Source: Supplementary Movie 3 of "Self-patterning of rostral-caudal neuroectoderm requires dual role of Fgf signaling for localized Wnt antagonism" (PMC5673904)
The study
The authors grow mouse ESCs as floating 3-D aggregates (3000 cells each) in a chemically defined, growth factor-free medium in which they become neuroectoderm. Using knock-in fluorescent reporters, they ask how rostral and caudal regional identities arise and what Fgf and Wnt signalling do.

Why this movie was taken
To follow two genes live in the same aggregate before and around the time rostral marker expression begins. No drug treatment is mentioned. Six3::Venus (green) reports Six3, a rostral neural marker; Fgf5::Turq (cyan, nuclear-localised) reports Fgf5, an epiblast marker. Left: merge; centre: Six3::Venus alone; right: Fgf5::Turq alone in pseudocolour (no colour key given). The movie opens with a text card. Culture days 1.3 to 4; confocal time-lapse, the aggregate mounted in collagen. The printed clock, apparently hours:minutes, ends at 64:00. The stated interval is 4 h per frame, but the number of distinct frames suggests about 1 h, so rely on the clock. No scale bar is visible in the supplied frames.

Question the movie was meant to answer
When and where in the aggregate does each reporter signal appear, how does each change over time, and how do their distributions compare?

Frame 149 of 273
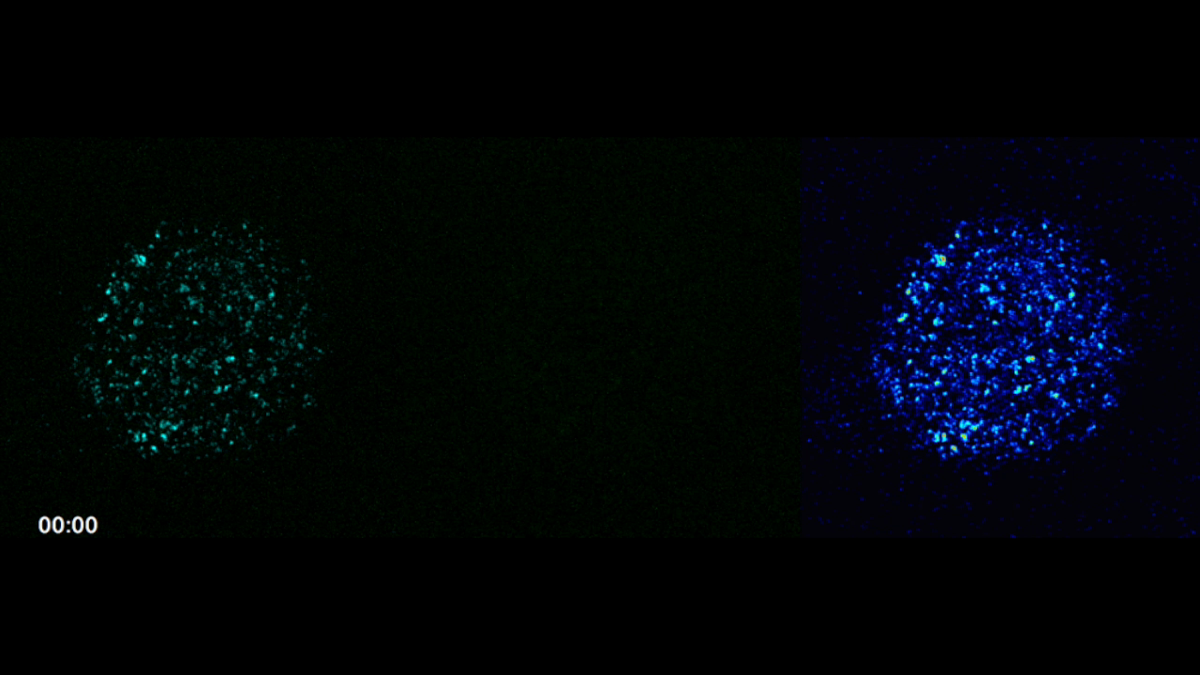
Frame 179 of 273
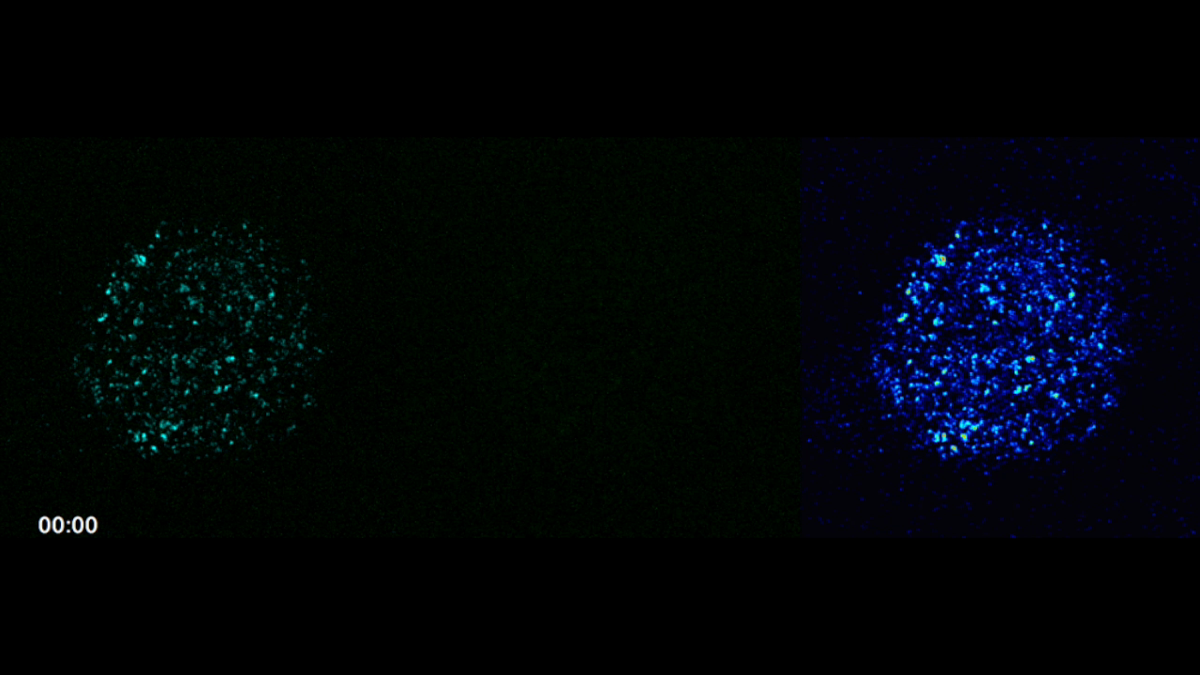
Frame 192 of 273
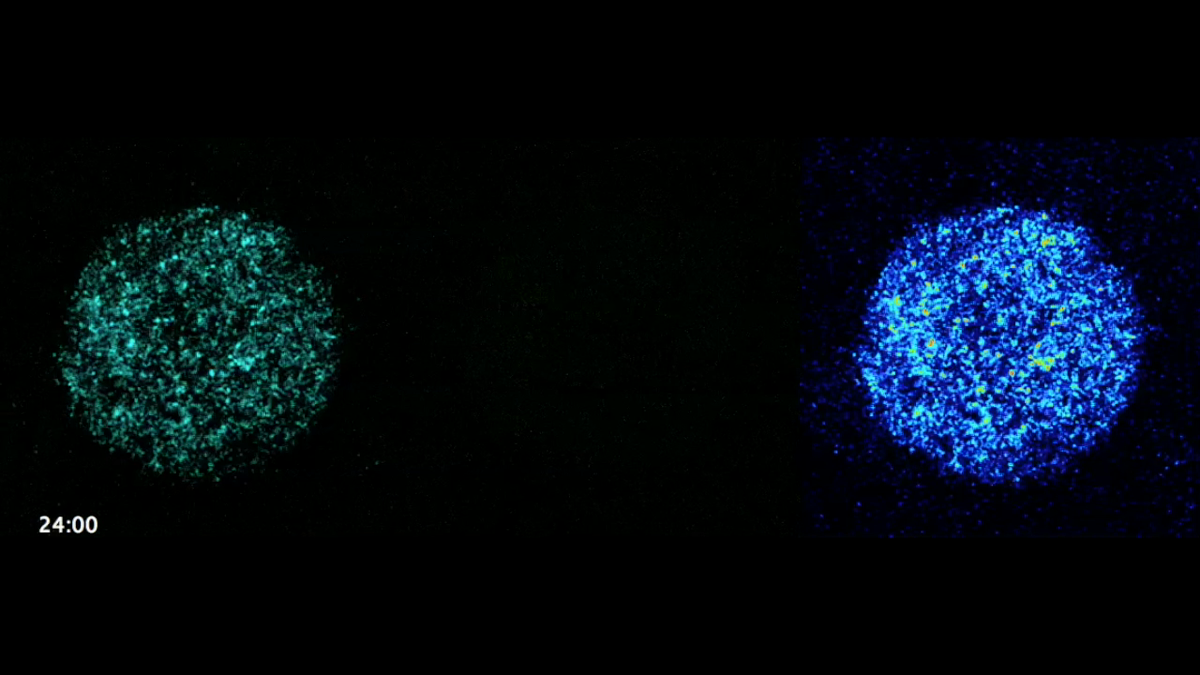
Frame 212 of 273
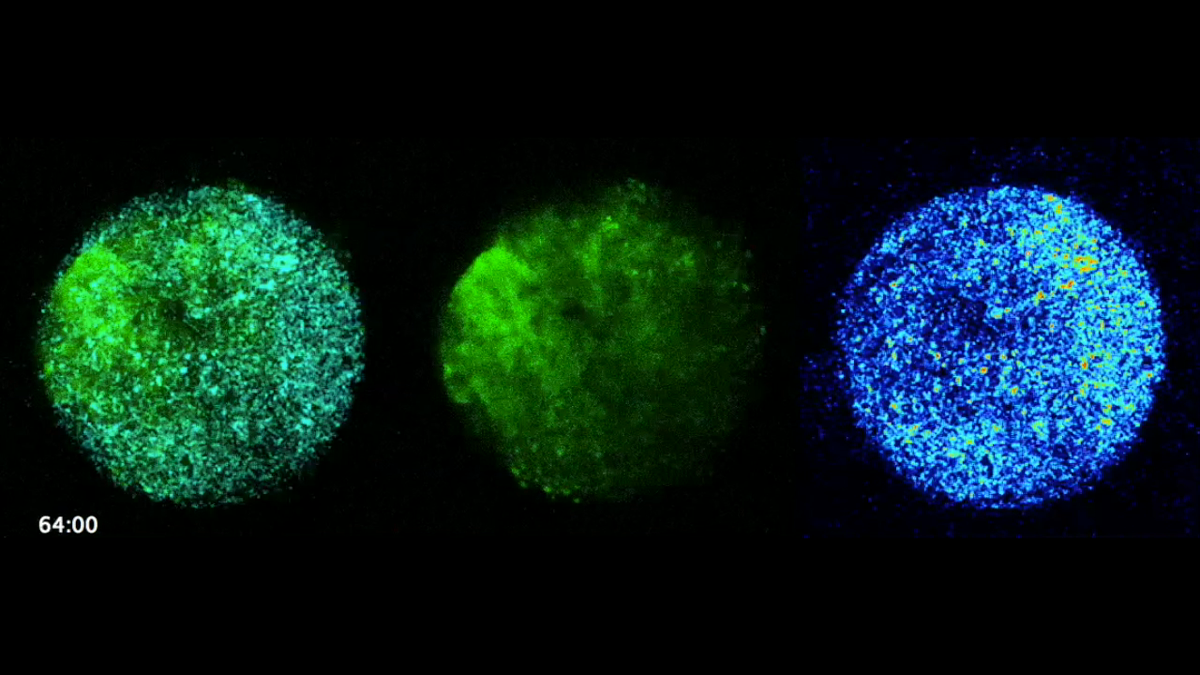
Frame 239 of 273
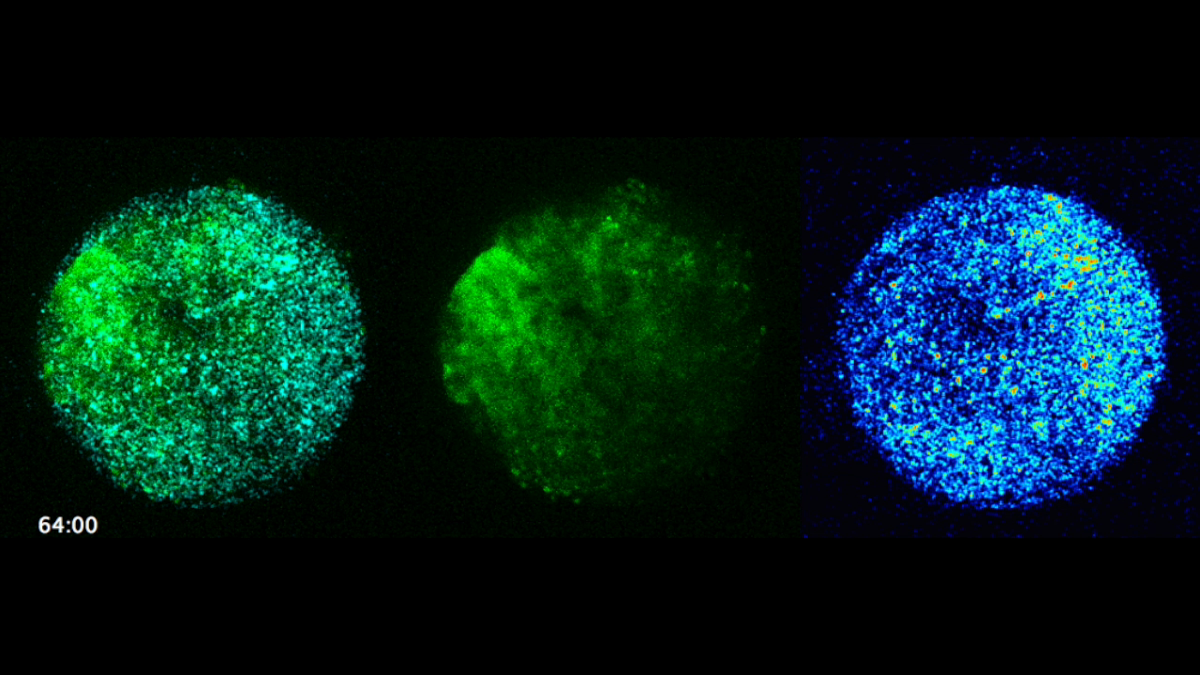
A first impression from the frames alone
A local peak of Fgf5 activity foreshadows where Six3 will rise, then empties out. Cells on one flank form a compact Fgf5::Turq focus by 36:00, while Six3::Venus there is barely above background. At 48:00 the flank is still Fgf5-high and Six3 is faint. By 60:00-64:00 it is the brightest Six3 region and its Fgf5::Turq has dropped below that of the opposite flank. So the rostral domain arises inside the epiblast-marker peak, not where Fgf5 was always low. The early rim spot of Six3::Venus stays in roughly the same sector from 36:00 to 64:00, which argues against the reversal being simple in-plane rotation of the ball. Possible explanations are earlier maturation of this flank, a brief high-Fgf5 state before rostral commitment, or gathering of advanced cells there.

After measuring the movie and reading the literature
Rostral brain patch starts as early-marker hotspot
In one filmed ball of mouse stem cells, the patch that later switches on the rostral neural gene Six3 was first the spot where the epiblast gene Fgf5 was brightest, and Fgf5 then faded there while it stayed on in the opposite half; whether this happens in other balls is untested.

This rests on one aggregate (1 of 1). The tests that would make it general, namely more aggregates, a constitutive nuclear marker and tracked nuclei, cannot be run here; none of the four other movies carries Fgf5.

When stem-cell balls turn into neural tissue, one side becomes rostral and switches on Six3. Was that side special beforehand? In this ball it was: it had been the brightest area of the epiblast reporter Fgf5.

The movie has 17 real time points, four hours apart. On the left flank Fgf5 formed a compact peak by 36 h (148 against 67 opposite), with Six3 barely above background. Six3 rose from 44 h while the flank was still Fgf5-high, and ended brightest (169 against 36). Fgf5 there fell to 53 as the opposite patch reached 108. Starting instead from the final Six3 domain gives the same answer: its Fgf5 was 1.64 times the rest at 36 h and 0.62 times at 64 h. The pseudocolour panel agrees.

The pattern does not rotate in the plane during the switch, bleaching would not spare the other half, and colour bleed-through is too small.

Several measurements count against a broad reading. Only one of the six strongest Fgf5 peaks at 36 h, the top one, became Six3 territory. A patch that size falls in the domain by luck 5-11% of the time. At 16 h another patch was almost as bright. Green background was already higher on this flank, so density or optics may add to the early peak, though they cannot explain the reversal. The small rim spot, the first green seen, had no Fgf5 peak before it, but may be loose cells. The paper's day-3 sections show no evident one-sided Fgf5 focus.

The paper already holds most of the biology: Fgf5-positive precursors, both reporters faintly in the same cells at day 3.3, and loss of Fgf5 rostrally. Its Fig 2b shows the hotspot, unmarked, while its schemes draw the day-3 ball as uniform. What is left as new is only the spatial link. Similar questions about early markers predicting an axis have been asked in gastruloids.

My reading is that this flank passed through the Fgf5-high state first and left it first (about 60%). Same cells and cause are untested. That Fgf5 peaks generally foretell the rostral site is possible (27%). Comparing day-2.7 Fgf5 with day-4 Six3 in many aggregates, with a constitutive marker, would settle it.

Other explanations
1) Brighter flank from density, thickness or optical depth: 25% for the early peak. For: pre-onset green is higher there (3.76 vs 2.34; present at time 0). Against: Fgf5 has little excess at 0-4 h (15/13, 19/22) and ends at half the opposite side; a fixed bias cannot reverse. Maps are not stably registered before about 12 h, so that control is weak, and a clump that later disperses is not excluded.
2) Rotation, or cells arriving from elsewhere: 10%. Against: 0 deg best alignment, and Six3 first glows inside the still Fgf5-high patch at 44-48 h. Out-of-plane roll and single-cell exchange remain possible; the paper reports Six3+ cells gathering into clusters.
3) Chance overlap of one of several Fgf5 peaks with the domain: null 5-11%, and n=1, so about 20% that it would not recur beyond chance even if real here. The upper-right peaks became the Fgf5-high side.
4) Turquoise bleed-through into Venus: at most the faint 32-36 h green. Six3/Fgf5 slope 0.009-0.020 at 16-32 h but 0.076 at 44 h. Rejected for the main rise.
5) Fgf5 drop from channel subtraction: 5%. No unmixing in the imaging passage; the Venus-bright rim spot keeps Fgf5 at or above its ring median at 36-44 h, although slightly below it at 52 h; fgf5 mRNA is several-fold higher in Rax::GFP-negative cells (Fig 4e).

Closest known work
Nearest: PMC5673904 (source, opened). Same: Fgf5+ precursors, day-3.3 co-expression, rostral loss of Fgf5, and the pictures themselves. Left as new: only the spatial link, in one aggregate, between the Fgf5 peak and the later Six3 site.
PMC4943650 (Fgf5-P2A-Venus mice, passages opened): reporter in epiblast and in forebrain neuroepithelium at E8.25; heterogeneous Fgf5 as a possible basis of differentiation bias. Differs: no Six3, no aggregate prepattern; Sox1 high in Fgf5-NEGATIVE EpiSCs, which leans against Fgf5-high meaning neural.
PMC11607688 (gastruloids, passages opened): asks whether an early marker predicts where T polarizes; Foxa2 did not, unlike a cited embryoid-body study (Sagy 2019, not opened).
PMC4833820 (passages opened): Wnt heterogeneity and Rax in aggregates; no Fgf5 in what was read.
PMC5399622, PMC4987683 (abstracts only): asynchronous pluripotency exit; variable onset in embryoid bodies.

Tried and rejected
In-plane rotation: rejected by alignment 32-64 h. Global bleaching: rejected, the opposite side holds or rises. Saturation or LUT artefact: rejected, merge and pseudocolour agree. Repeated frames: two per time point only; frames from 213 on are a still with altered colours, unused. 'About twice as bright already at 16 h' as a lone focus: narrowed, since the upper-right patch was nearly as bright (ratio 1.15). General rule that Fgf5 peaks become Six3 sites: not supported within this ball (1 of 6 peaks at 36 h). The reader's rim-spot landmark: stays at 109-124 deg but appears abruptly at 32-36 h (2.3 to 41), stays at 34-51, and breaks into bright dots at the edge; possibly loose cells. Fgf5 there was at or below the ring median at 16-32 h, so if truly Six3 it is an exception to the reading. Four other movies show Rax, Six3/Irx3 or 7Tcf only.

